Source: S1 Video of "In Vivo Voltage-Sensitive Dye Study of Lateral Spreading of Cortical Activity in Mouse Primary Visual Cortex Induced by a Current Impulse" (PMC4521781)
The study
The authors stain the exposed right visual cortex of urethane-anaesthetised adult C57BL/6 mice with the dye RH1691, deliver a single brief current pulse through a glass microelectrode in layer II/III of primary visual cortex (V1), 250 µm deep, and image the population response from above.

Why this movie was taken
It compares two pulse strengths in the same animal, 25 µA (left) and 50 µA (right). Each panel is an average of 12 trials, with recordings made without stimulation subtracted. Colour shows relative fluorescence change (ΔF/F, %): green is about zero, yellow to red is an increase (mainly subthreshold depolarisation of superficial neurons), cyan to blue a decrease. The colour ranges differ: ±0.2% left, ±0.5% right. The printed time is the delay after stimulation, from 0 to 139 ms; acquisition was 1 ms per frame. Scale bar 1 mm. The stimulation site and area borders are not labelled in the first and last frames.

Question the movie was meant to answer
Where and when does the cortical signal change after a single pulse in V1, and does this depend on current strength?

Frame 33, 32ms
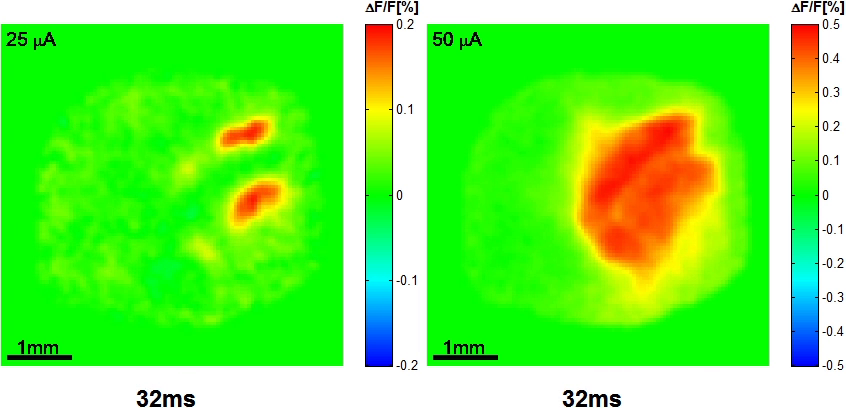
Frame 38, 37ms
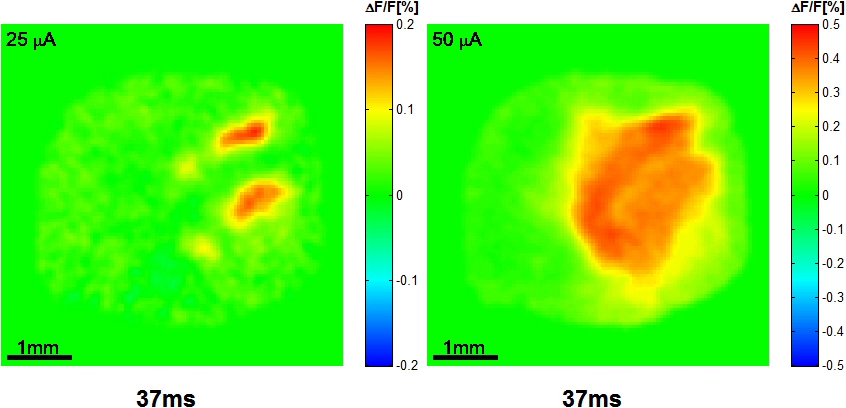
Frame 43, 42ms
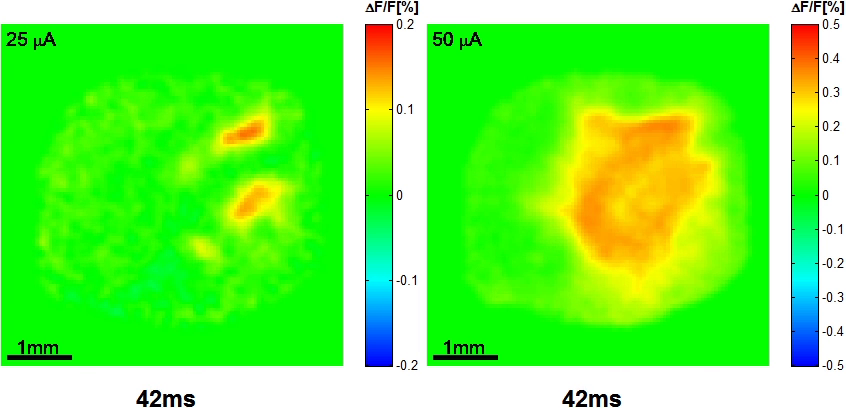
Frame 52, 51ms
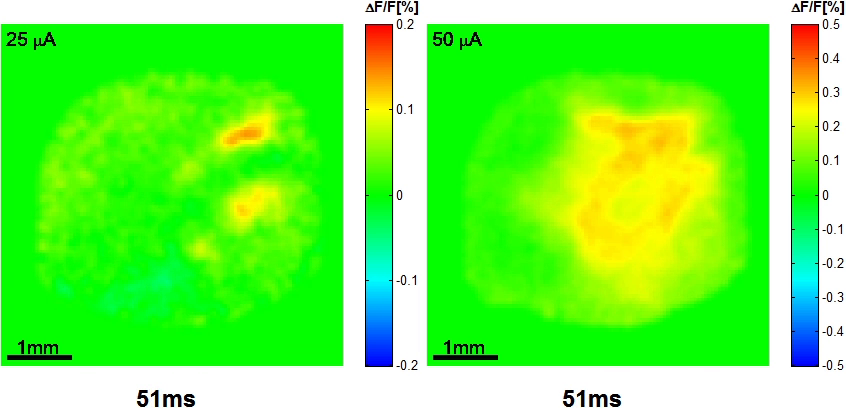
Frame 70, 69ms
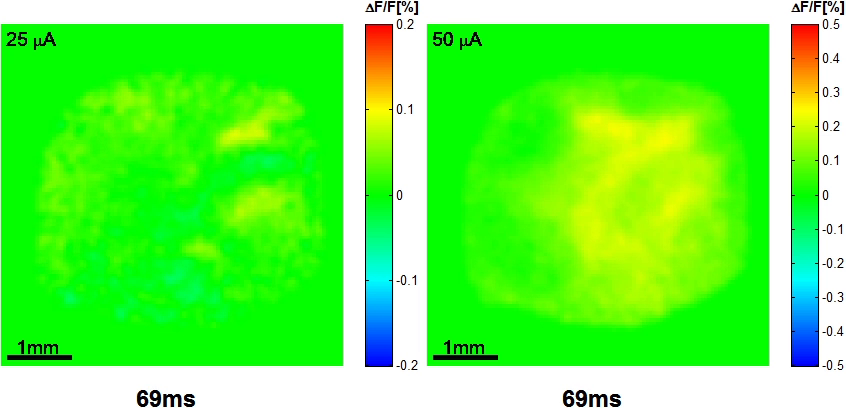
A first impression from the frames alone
A fourth site is recruited last and outlasts every earlier focus. The notes call this the lingering end of the band, but it seems to be a separate, late site. At 28 ms it is only weakly depolarised skirt. Between about 31 and 43 ms it grows into a corner of about 0.3% while the core and the three early targets are falling. From about 71 ms it is the strongest tissue in the field, and it is still slightly raised at 139 ms. No matching focus is convincing at 25 µA. Inference: this may be a second-stage target driven by the higher areas rather than directly by V1, with strong recurrent excitation or little inhibition. A patch with slow drift or a vascular signal is the main alternative.

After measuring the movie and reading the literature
Front edge of visual cortex stays active longest
After one strong pulse in mouse primary visual cortex, a patch about 1.6 mm away, in front and to the side, lights up late and fades slowest; it looks like an end of the spreading wave rather than a fourth separate target, and the authors already describe late, sustained activity in front of V1.

What cannot be tested comes first: there are no unstimulated or single trials, no area map and no silencing at this place. Cause and area are therefore inference, and the main data are one animal.

A strong pulse in mouse V1 excites the stimulated spot, three satellites in higher visual areas, then a fused wave. I decoded colours to dF/F and followed the corner the first reader noticed, 1.2 mm anterior and 1.12 mm lateral of the electrode.

The timing is real. The corner crosses 0.1% at 26 ms against 3-13 ms for the early foci, peaks at 0.30% at 42-45 ms while they fall, and is the strongest tissue from about 72 to 132 ms. It is absent at 25 uA, where all four early foci are detected.

"Fourth site, recruited last" is not supported. Latency shortens continuously from the corner to the lateral band, with no independent minimum at 0.1 or 0.15%, and a stable peak separates only after 42 ms. Other margins rise later, and at 139 ms it is little above a field-wide drift.

A late anterolateral zone with an anteromedial partner appears in 3 of 3 animals. The stricter claim does not repeat cleanly. In S2 the anteromedial zone leads first and the signal is below zero by 139 ms. In S3 the strongest late spot was recruited early, at 11 ms.

My reading (about 70%) is that the corner is an end of the multisynaptic wave, left standing as V1 and the early foci repolarise. Two measurements go against a pure version. The corner holds more late signal than pixels matched for peak and arrival: 0.207 vs 0.151% in S1, where selection inflates it, then 93rd percentile in S2 and 79th in S3 at the same position. And S3 has an independent latency minimum nearby at 17 ms, at 0.1% but not 0.15%. A discrete relayed target therefore keeps about 18%. TTX in LM reducing anterior sites in the 2016 paper is compatible with relay but does not test this patch.

The source paper already says anterior V2 rises at about 20 ms and outlasts V1, and Fig 7C plots two latest-falling anterior zones. I opened Figs 1-8 and S1-S3 Figs; none traces this patch. The nearest other paper, PMC4751260, calls time courses similar across extrastriate sites. What is left as new is a possible extra slowness of one patch, firm in no more than one animal. I score it low.

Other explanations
1. Discrete second-stage target driven by higher areas (reader's reading), about 18%. Needs an independent onset and loss after silencing the second focus. Onset test: 0 of 3 animals at 0.15%, 1 of 3 (S3) at 0.1%. Silencing: cannot be run here; in the group's 2016 paper TTX in LM cut anterior sites D and E to 55-59% (D not significant, n = 2; E n = 3) and delayed the signal anterior to visual cortex. For: similar place in three animals, slow decay, later separate maximum. Against: that paper finds latencies too short for relay in some trials at E, F and G; whether this patch is one of its sites is unknown, and its 15% latencies (8-15 ms) are earlier than the roughly 20 ms here.

2. Slow drift or vascular signal, about 6% for the peak. Needs no-stimulus trials: not available. For: field-wide late rise makes most of the 139 ms value; arc-like edges near this region in S3 may be a vessel (inference). Against: rise within about 15 ms, absent at 25 uA, recurrence in other animals.

3. Display clipping, about 2%: the site never exceeds 0.30% and comparisons after 45 ms are unclipped.

4. Slow direct V1 axons or a thalamic loop, about 4%: not testable.

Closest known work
PMC4521781 (source, opened) is nearest. Same: late, sustained anterior V2, and latest-falling anterolateral and anteromedial zones plotted in Fig 7C for the S2 animal. Differs: no single patch followed, no second-stage target proposed.

PMC4751260 (same group, 2016, opened in part). Same stimulation; seven extrastriate sites (LM, AL, and by surmise RL, A, PM, AM, P/POR) with 15% latencies of 8-15 ms, mixed direct and relayed input, TTX in LM. States that time courses are qualitatively similar at all sites. No longest-lasting site in the passages read.

PMC11002944 (not opened; search entry only): microstimulation in mouse visual cortex with slower calcium and haemodynamic signals.

Left as new: a decay at this patch slower than pixels matched for peak and arrival, clear in 1 animal, mostly repeated in a second, weak in a third.

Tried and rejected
Clipping as cause: rejected. Independent latency focus at the corner in S1: not found at 0.1 or 0.15%, while the early targets are. Counterpart at 25 uA: not found, early foci found. "Just as slow as any weak late pixel": rejected in S1, mostly in S2, not clearly in S3. "Same patch is always the last and strongest": rejected; in S2 the anteromedial zone leads at 60 ms and the anterolateral from 66 ms; in S3 the anteromedial zone leads at 66 ms and otherwise A 1.17/L 0.75, which crosses 0.1% at 11 ms beside an early latency minimum. First S3 stimulation fit landed on scale-bar text and was redone masked. Limits: S2 is thresholded and clips at 0.6%; S3 clips at 0.8% (41% of its own anterolateral spot is clipped at peak, so its peak-matching is weak).

